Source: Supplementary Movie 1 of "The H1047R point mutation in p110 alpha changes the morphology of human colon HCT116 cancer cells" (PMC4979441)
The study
The authors compare human colorectal cancer HCT116 cells that carry only wild-type (WT) or only H1047R mutant (MUT) p110α, the catalytic subunit of PI3K. Both lines were made from parental HCT116 by deleting one PIK3CA allele. They ask whether the mutation affects cell shape, the actin cytoskeleton and motility.

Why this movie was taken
It is one of a pair following living WT and MUT cells without any directional stimulus. The caption does not name the genotype; from the order in the text this is most likely WT, with MUT in Movie 2. Cells were transfected with Lifeact-GFP (green, labels F-actin), cultured for 24 h in a chambered cover glass dish and filmed on a confocal microscope with a 40x water objective. Left: green fluorescence; middle: transmitted light (DIC); right: overlay. The figure legend gives 20 min of imaging; with 120 frames this would be about 10 s per frame (inferred; no clock is printed). Scale bar 10 µm.

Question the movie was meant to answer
What shape do these cells have, and where and how do they extend protrusions over time when no directional signal is given?

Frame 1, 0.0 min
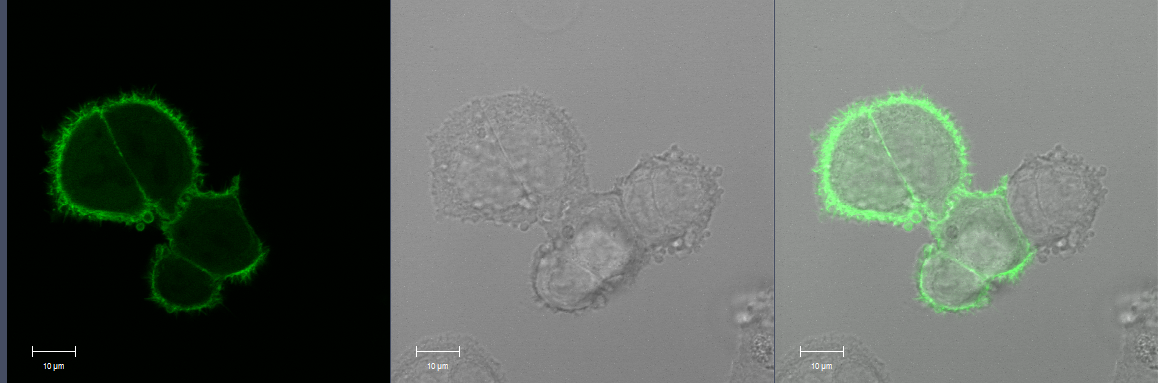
These HCT116 colorectal cancer cells are epithelial, growing as a small adherent cluster, and Lifeact-GFP reports their filamentous actin. Beneath the plasma membrane an actin cortex, tensioned by myosin, sets cell shape, while new filaments polymerising against the membrane push out protrusions. In many cell types, PI3K's lipid product PIP3 helps recruit Rac activators that favour branched actin and broad lamellipodia; H1047R raises p110α activity. With no gradient supplied, the movie tests whether the cells choose a protruding side by themselves. These are probably the WT cells.

At this moment the cells are rounded and compact, with no obvious front. F-actin is concentrated at the cortex, and short, spiky, filopodia- or microvillus-like projections cover nearly all the free surface of the four labelled cells. Where partners touch, the border is thin, smooth and fairly straight, so contact seems to suppress protrusion there. The middle cell is more angular, with a larger projection at one corner, perhaps a local protrusion or a retraction remnant. Small actin-rimmed spheres near the junction between the pairs could be blebs or released vesicles. The cells to one side lack Lifeact signal but have similarly rough edges in DIC, suggesting that the spikes are not caused by the probe. No stress fibres appear, though this optical section may miss the basal surface.

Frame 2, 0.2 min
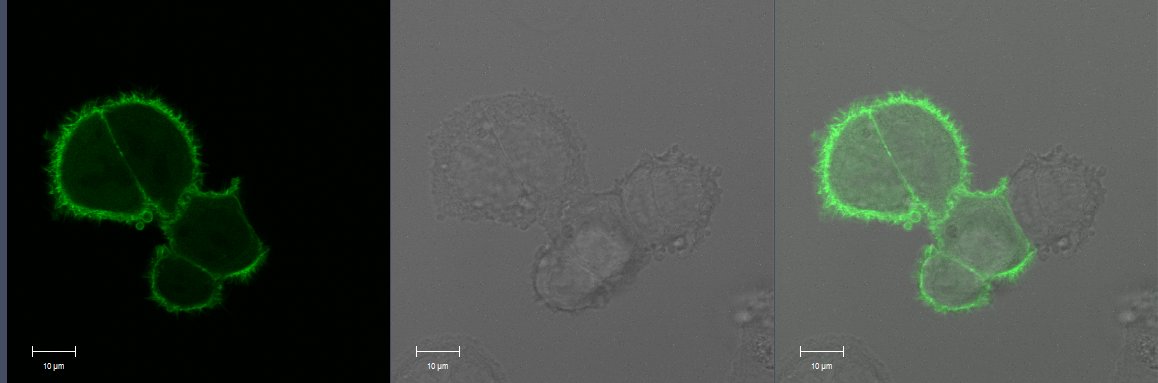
Over about ten seconds the cells hold their overall shape while the fine actin structures at their free surface change. The cortex and the thin cell-cell borders stay in place, so no cell has spread, moved or formed a front. The individual spikes around the large pair and along the middle cell's free edge differ in length and angle. This could be actin turnover, or just flexible projections swaying through a thin optical section; one interval cannot separate the two.

The clearest difference is in the middle cell's corner projection, whose pointed tip is now blunter and more knobbed. Its F-actin may be reorganising or the tip bending, but the base has not advanced, so this is not yet sustained protrusion. The projection stands where the free surface meets the unlabelled neighbour, and the straight side below it faces that cell. The middle cell's angular shape therefore probably reflects tension and adhesion at its contacts rather than polarity for migration.

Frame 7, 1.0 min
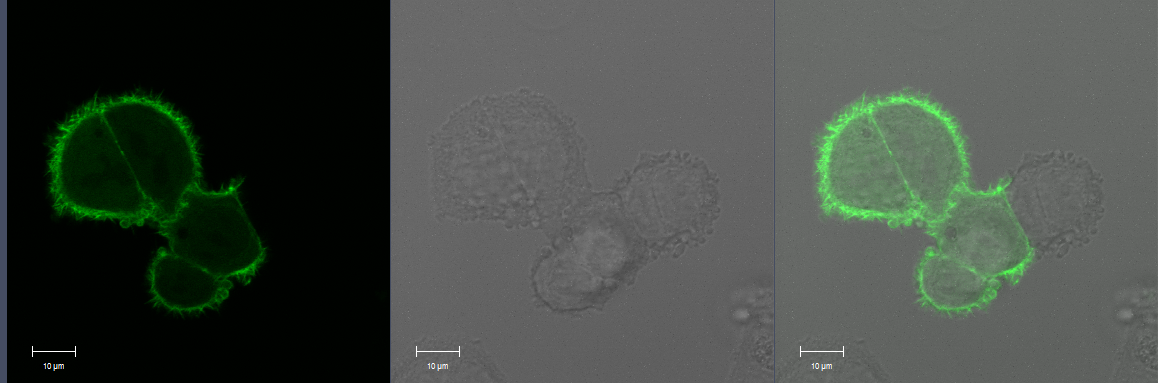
The small cell is blebbing beside its contact with the middle cell. In a bleb, membrane pulls away from or breaks through the actin cortex, and cytoplasmic pressure inflates it. Here a faint, rounded bulge appears by 0.3 min and gains a thin F-actin rim by 0.5 min, when it is about 3 µm across. Smaller blebs swell beside it by 0.7-0.8 min, and by 1.0 min two or three adjoining loops, still open, carry brighter rims. This fits a cortex rebuilding under the bare membrane; in other cells blebs expand for about 10-30 s and are pulled back over 1-2 min, probably by myosin (PMC4632591), which is not labelled here.

The actin-rimmed spheres under the large pair also shrink and change within tens of seconds, while others appear beside them, which favours blebs over the released vesicles I suggested earlier. At the opposite end of the small cell's contact, nearest the large pair, small loops condense into a bright spot. These sites lie near the ends of cell-cell contacts, perhaps where the cortex is weaker or tension higher.

Elsewhere the spikes keep rearranging around the free surface, and the corner projection becomes spikier without its base advancing. The contacts hold and no cell has formed a front, so protrusion remains local and brief.

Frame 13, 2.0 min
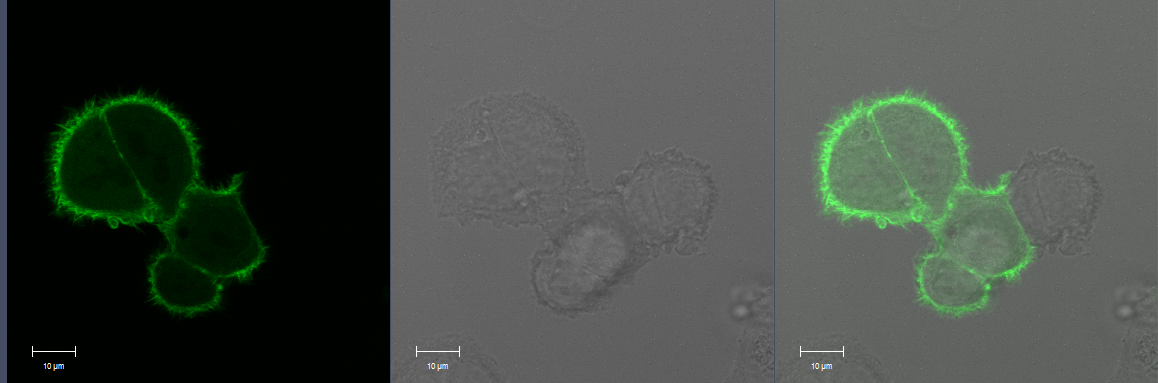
The cluster keeps blebbing in the same few places, with each bleb following its own cycle. The small cell finishes pulling in the blebs beside its contact with the middle cell: their open, F-actin-rimmed loops shrink by about 1.3 min and condense to a bright spot at the contact's end. This fits the cortex rebuilding and contracting suggested earlier. Under the large pair, meanwhile, the blebs are small at 1.3 min, two clear loops stand out by 1.5-1.7 min, and one main loop remains at 2.0 min. This staggered timing points to local cortical weakness rather than a pressure surge across the cluster, although DIC texture suggests a slight focus change, which could alter apparent bleb size.

The middle cell's corner projection widens from a spiky tip into a blunt, rounded lobe by 1.8 min, then narrows slightly, so it may be a small ruffle or bleb. Its base still does not advance. The large pair's border bends slightly but stays intact, and no cell spreads or chooses a front.

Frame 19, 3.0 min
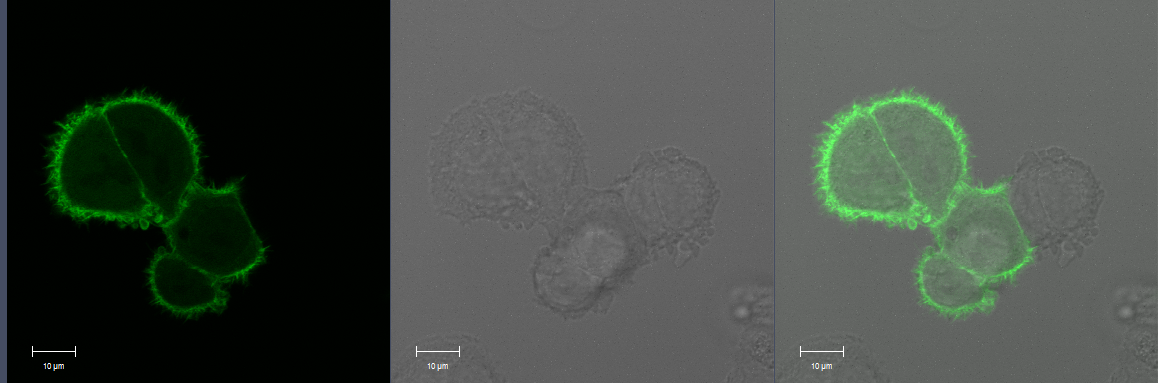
The small cell starts a second bleb beside its contact with the middle cell, almost where the last one was pulled in. The bulge is a faint haze by 2.2 min, only slightly brighter than the cytoplasm, and is rounded by 2.5 min and nearly 4 µm across with little F-actin rim, so unbound Lifeact carried in by cytoplasm probably gives the early signal. A rim is clearer by 2.7-2.9 min, and the bleb is smaller and denser at 3.0 min. Repetition here suggests that the rebuilt cortex stays weak, or that local tension remains high. At the opposite end of the same contact, another pale bulge appears at 2.9 min.

Under the large pair, the outlying bleb shrinks into the cortex by about 2.7 min while new actin-rimmed loops form nearer the junction, one condensing by 3.0 min. The unlabelled neighbour's lower free edge also pushes out a large lobe in DIC, so blebbing is unlikely to be a Lifeact effect.

The middle cell's corner lobe thins and shortens, which supports a transient ruffle or bleb. Contacts hold, and no cell spreads or forms a front.

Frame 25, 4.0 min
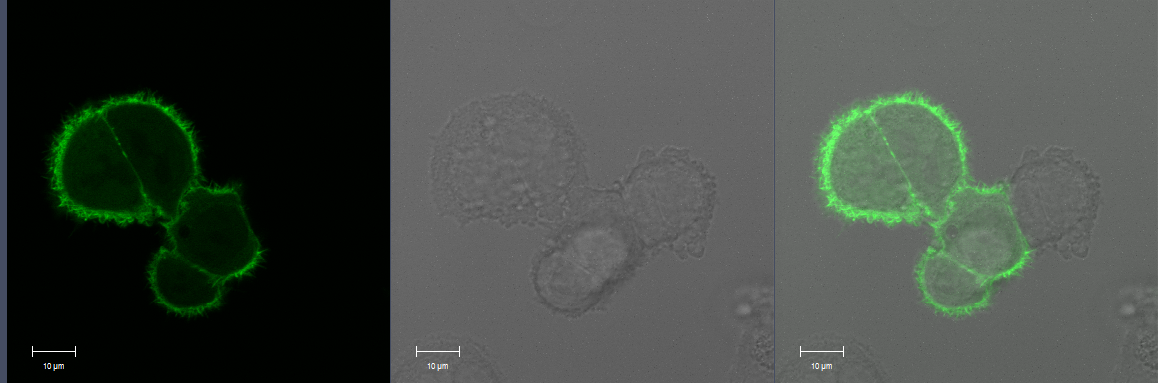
The labelled cells pull in their blebs over this minute, so their free surfaces return to a cortex covered mainly in short spikes. The small cell's second bleb, already dense at 3.0 min, shrinks steadily and is nearly level with the cortex by about 3.9 min. At the opposite end of the same contact, small actin-rimmed loops are clearest around 3.5-3.7 min, then collapse. Under the large pair, the open loops close into the spiky margin by 4.0 min. Retraction after a rim has formed again fits an actomyosin cortex reasserting itself, though a slight focus drift, suggested by the DIC texture, could hide some remaining blebs.

The unlabelled neighbour instead develops more pronounced lobes on its free edge, so blebbing has not stopped throughout the cluster. The large pair's border straightens slightly and keeps its F-actin puncta, perhaps adhesion sites, which suggests a tensed, stable contact. The spikes still rearrange, but no cell spreads or builds a front.

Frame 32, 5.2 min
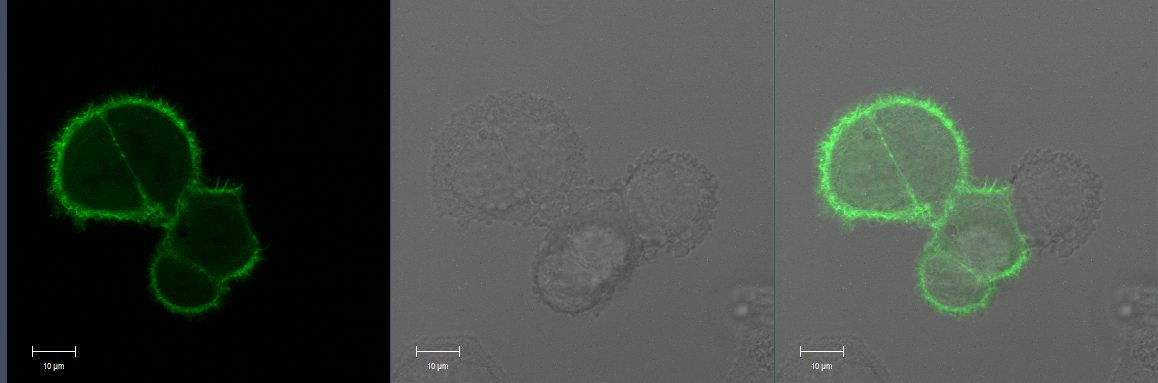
The unlabelled neighbour draws in some of its blebs but not others. The broad lobes on its upper edge give way to a finely scalloped margin by about 5.0 min, so the cortex there has probably regained hold of the membrane. Its lower edge still carries rounded lobes at 5.2 min, and new ones appear next to its contact with the middle cell from 4.5 min, so recovery is local rather than cell-wide. In the labelled cells, blebbing persists at the inner end of the large pair's border, where small actin-rimmed loops reappear from about 4.7 min and keep changing shape, again marking this junction as a weak or tense spot.

The middle cell's free edge carries longer, straighter, better separated spikes from 4.7 min, resembling filopodia with bundled actin. They may be elongating, but spikes sharpen around the large pair at the same time and the small cell's contact blurs, so a slight focus shift may explain part of this, although the middle cell's vacuole stays in the section. The actin band at the base of the spikes does not advance. Contacts hold, and no cell broadens a lamellipodium or chooses a front.

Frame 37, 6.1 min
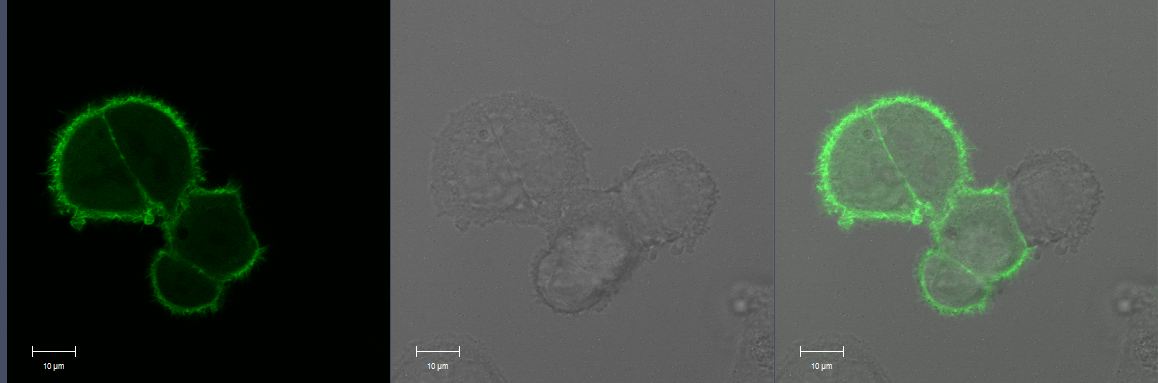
The left cell of the large pair blebs on its lower free edge, well away from any cell-cell contact. A faint bulge at 5.2 min rounds up by 5.4-5.5 min, then its F-actin signal strengthens until it is a dense knob by 6.1 min, consistent with cortex reassembling under detached membrane. Blebbing is therefore not confined to contact ends, as I had suggested; these may simply be favoured sites among other weak spots in the cortex.

At the inner end of the pair's border, a separate actin-rimmed loop is distinct by 5.4 min, brightens with little loss of size until 5.9 min, then fills in as a dense knob. Its rim may have halted expansion before contraction took over. The small cell's loop at the end of its contact nearest the large pair shrinks sooner, condensing to a bright spot by about 5.7 min.

The middle cell's long spikes shorten while its vacuole holds the same contrast, which makes real turnover or bending more likely than a focus shift, though DIC texture still changes. Contacts hold, and no cell forms a front.

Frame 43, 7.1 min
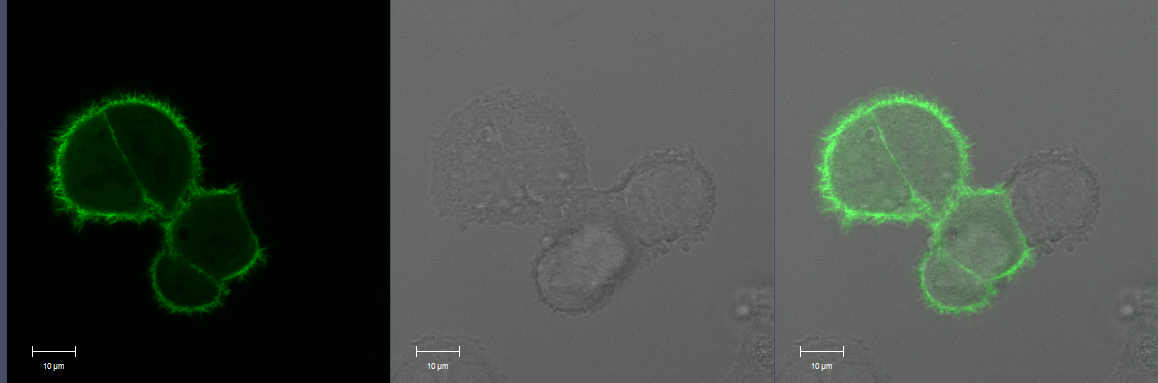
The left cell of the large pair finishes pulling in its lower-edge bleb, and the surface returns to spikes rather than a smooth membrane. The dense knob flattens from 6.2 min and is a splayed tuft of F-actin projections about 3 µm tall by 6.6-6.7 min, while the compact loop at the inner end of the pair's border collapses over the same period. By 7.1 min spikes line most of this edge. Retraction probably gathers the spare bleb membrane into actin-supported folds or microvilli, a reserve for later blebs.

The small cell keeps blebbing beside its contact with the middle cell. At the outer end, a faint bulge at 6.2-6.4 min is rounded by 6.6 min, brightens by 6.7 min and is a compact knob by 7.1 min, a fast cycle. At the inner end, a rounded bulge shows in DIC at 6.9-7.1 min with little F-actin; it may be membrane without cortex yet, or it may lie above or below the confocal section. The unlabelled neighbour keeps small lobes. Contacts hold, and no cell forms a front.

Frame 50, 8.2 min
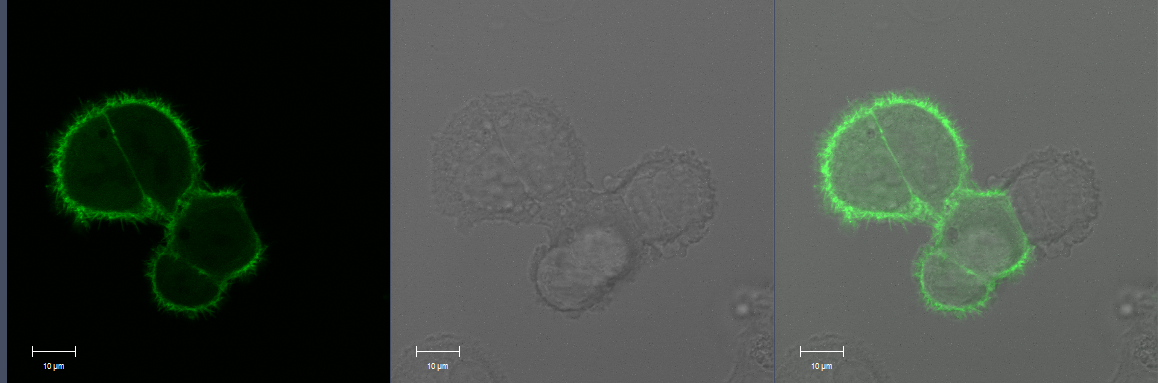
The labelled cells are in another quiet phase, with the cortex holding the membrane and spikes dominating the free surface. The small cell's bulge at the inner end of its contact, visible mainly in DIC at 7.1 min, shrinks by about 7.6 min, and an F-actin-rich patch is present there by 7.7-7.9 min. That order fits actin reassembling under a bare bleb and helping pull it in, though the bulge may have lain outside the confocal section.

The unlabelled neighbour is not quiet. Beside its contact with the middle cell, a flat ledge at 7.2-7.6 min swells into a clear round bleb by 8.1-8.2 min, and a broad lobe grows on its lower edge from 7.9 min. Neighbours in one cluster therefore bleb out of step.

At the inner end of the large pair's border, open actin loops gather into a denser wedge by about 7.7 min, probably under tension at the junction. The left cell keeps the tuft left by its retracted bleb, so that folded membrane or bundled actin lasts longer than the bleb did.

Thin spikes reach across the notch between the large pair and middle cell around 7.7-8.1 min, but a slight focus change could reveal them. No cell spreads or forms a front.

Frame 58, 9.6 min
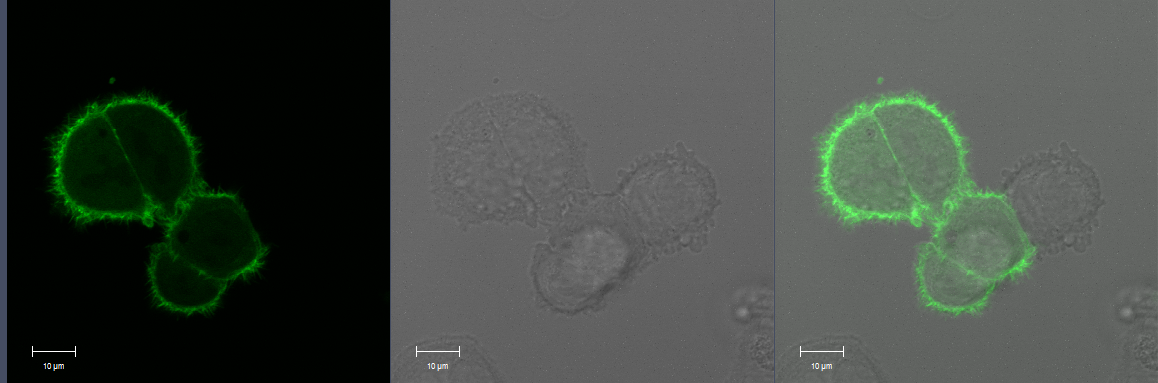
The labelled cells resume blebbing at the inner end of the large pair's border, where the dense F-actin wedge had seemed to mark a pause. The wedge loosens into small loops by 8.9 min, a faint bulge projects below it at 9.1 min, and an actin-rimmed loop stands out by 9.4 min before becoming slightly more compact at 9.6 min. Repeated blebbing here supports a lastingly weak or tense cortex at this junction. The small cell joins in at the end of its contact nearest the large pair, where a pale bulge at 9.1 min becomes small rimmed loops by 9.2-9.6 min. The left cell's tuft shrinks a little but still stands 2-3 µm tall, so its membrane folds or actin bundles are slow to disperse.

The unlabelled neighbour pulls in the bleb beside its contact with the middle cell by 8.9 min, and another rises nearby from 9.1 min. Its lower lobes enlarge from about 8.7 min. The middle cell's upper corner softens by 9.6 min, perhaps from eased contact tension, though a focus shift could explain it.

A Lifeact-positive particle drifts toward the large pair from outside, so it is probably floating cell debris or a vesicle, not something this pair is seen shedding. No front forms.

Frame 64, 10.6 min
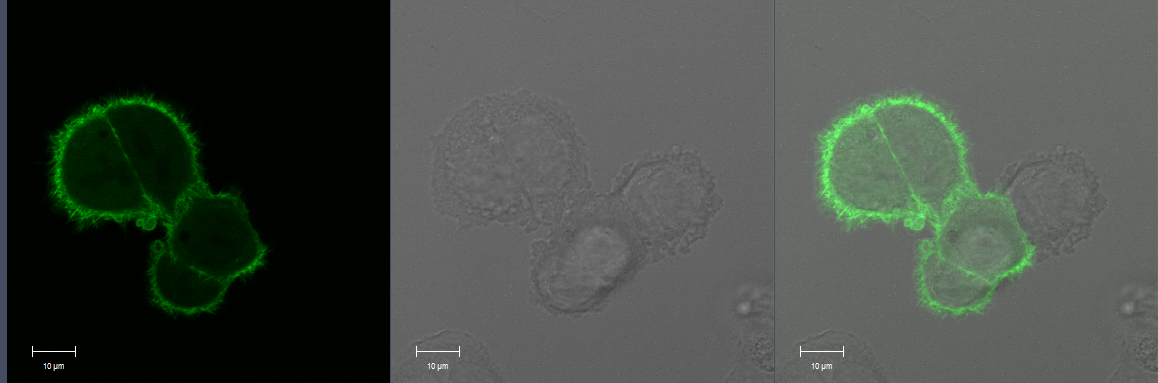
The large pair blebs again at the inner end of its border, this time as a cluster rather than a single sphere. The 9.6 min loop has only just condensed to a bright knob when pale lobes swell beside it at 9.8-9.9 min. By 10.1-10.3 min two adjoining lobes carry distinct F-actin rims, the larger about 3.5 µm across, and by 10.6 min they are brighter and slightly smaller. New membrane probably gives way next to, or through, a cortex that has only just rebuilt, so one retraction leads into the next expansion.

The small cell blebs at the end of its contact nearest the large pair on its own schedule: a faint bulge beside the earlier loops at 9.9 min becomes a large oval by 10.1-10.3 min, and its rim brightens as it becomes compact by 10.6 min. The unlabelled neighbour's bulge beside its contact with the middle cell is largest at 10.1-10.3 min and smaller by 10.6 min, while it keeps its lower lobes.

At the middle cell's upper corner a faint Lifeact haze builds from 10.1 min, well below the cytoplasmic level, perhaps a thin protrusion or one outside the section. The drifting particle is gone by 9.7 min, which fits floating debris. Elsewhere spikes rearrange, contacts hold and no front forms.

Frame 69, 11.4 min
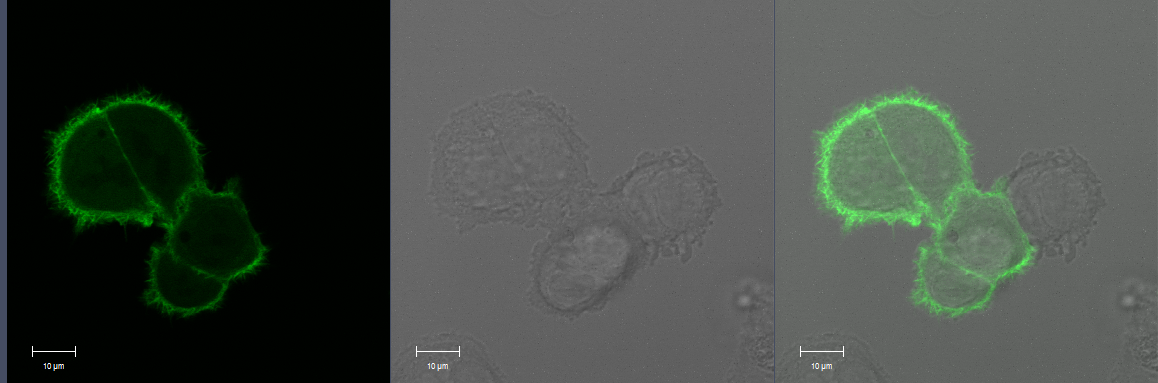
The large pair pulls in its bleb cluster within about 50 seconds, as the rebuilt cortex regains hold of the membrane. The adjoining lobes at the inner end of its border shrink to one rimmed loop by 10.9 min, a compact knob by 11.1-11.3 min and a small F-actin-rich bump at 11.4 min. Another knob condenses at the border's opposite end by 11.1 min. The small cell's bleb at the end of its contact nearest the large pair retracts faster, almost gone by 10.9 min, and leaves a ragged, spiky tuft there from 11.1 min. This is the second site where spikes replace a bleb, supporting the idea that spare membrane is folded around actin. On the small cell's lower free edge, away from contacts, a new rounded lobe rises by 11.3 min.

The middle cell raises a projection again at the upper corner that bore one when the movie began. The faint haze there thickens into a pale, rounded dome with about the cytoplasmic level of Lifeact at 11.1-11.3 min, then becomes F-actin-rich and ragged by 11.4 min. This order resembles a bleb gaining cortex, but the rise took over a minute against 10-20 seconds for the round blebs, so a ruffle entering the optical section is also possible.

The unlabelled neighbour keeps its lower lobes. Contacts hold and no front forms.

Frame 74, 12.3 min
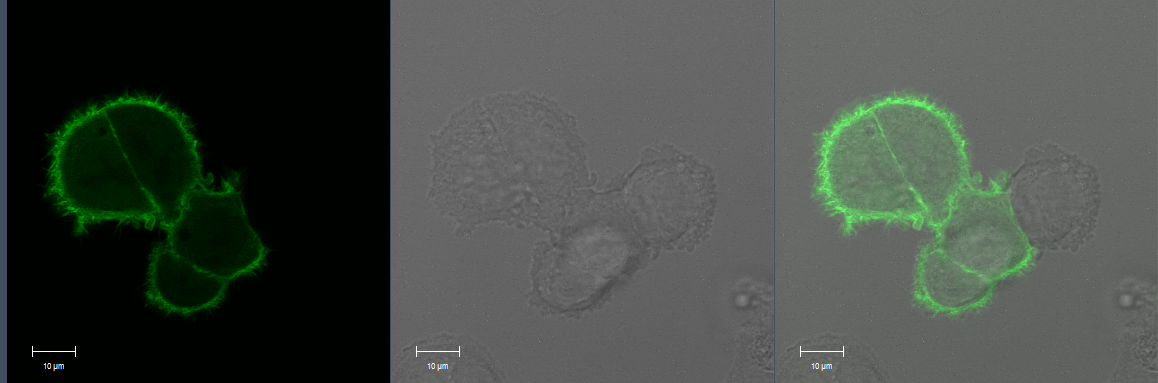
The middle cell's corner projection proves persistent: the pale dome grows to nearly 5 µm tall by 11.6 min, splits into several F-actin-rich spikes by 11.8-11.9 min, and stays splayed from a dense base to 12.3 min. It began with little F-actin, but it is now clearly actin-built. The cell edge beneath stays fairly straight rather than advancing with it, so this is a local ruffle or filopodial cluster, not a lamellipodium. In the notch beside the large pair, a small loop is faint at 11.6 min, rimmed by 11.9 min and joined to the edge by a thin stalk at 12.3 min; it could be a bleb or a curled projection cut by the optical section.

The left cell of the large pair lengthens the tuft on its lower free edge, through a long thin spike at 11.6-11.8 min, into an F-actin-rich projection about 4 µm tall. It too stays local.

At the inner end of the large pair's border, the earlier bump gives way to another small rimmed loop by 12.1 min. The small cell's lower free edge carries a bleb that is rounded at 11.9 min and then shrinks, showing again that blebbing is not confined to contacts. The unlabelled neighbour spreads a broad, low lobe on its upper edge by 12.1 min. No front forms.

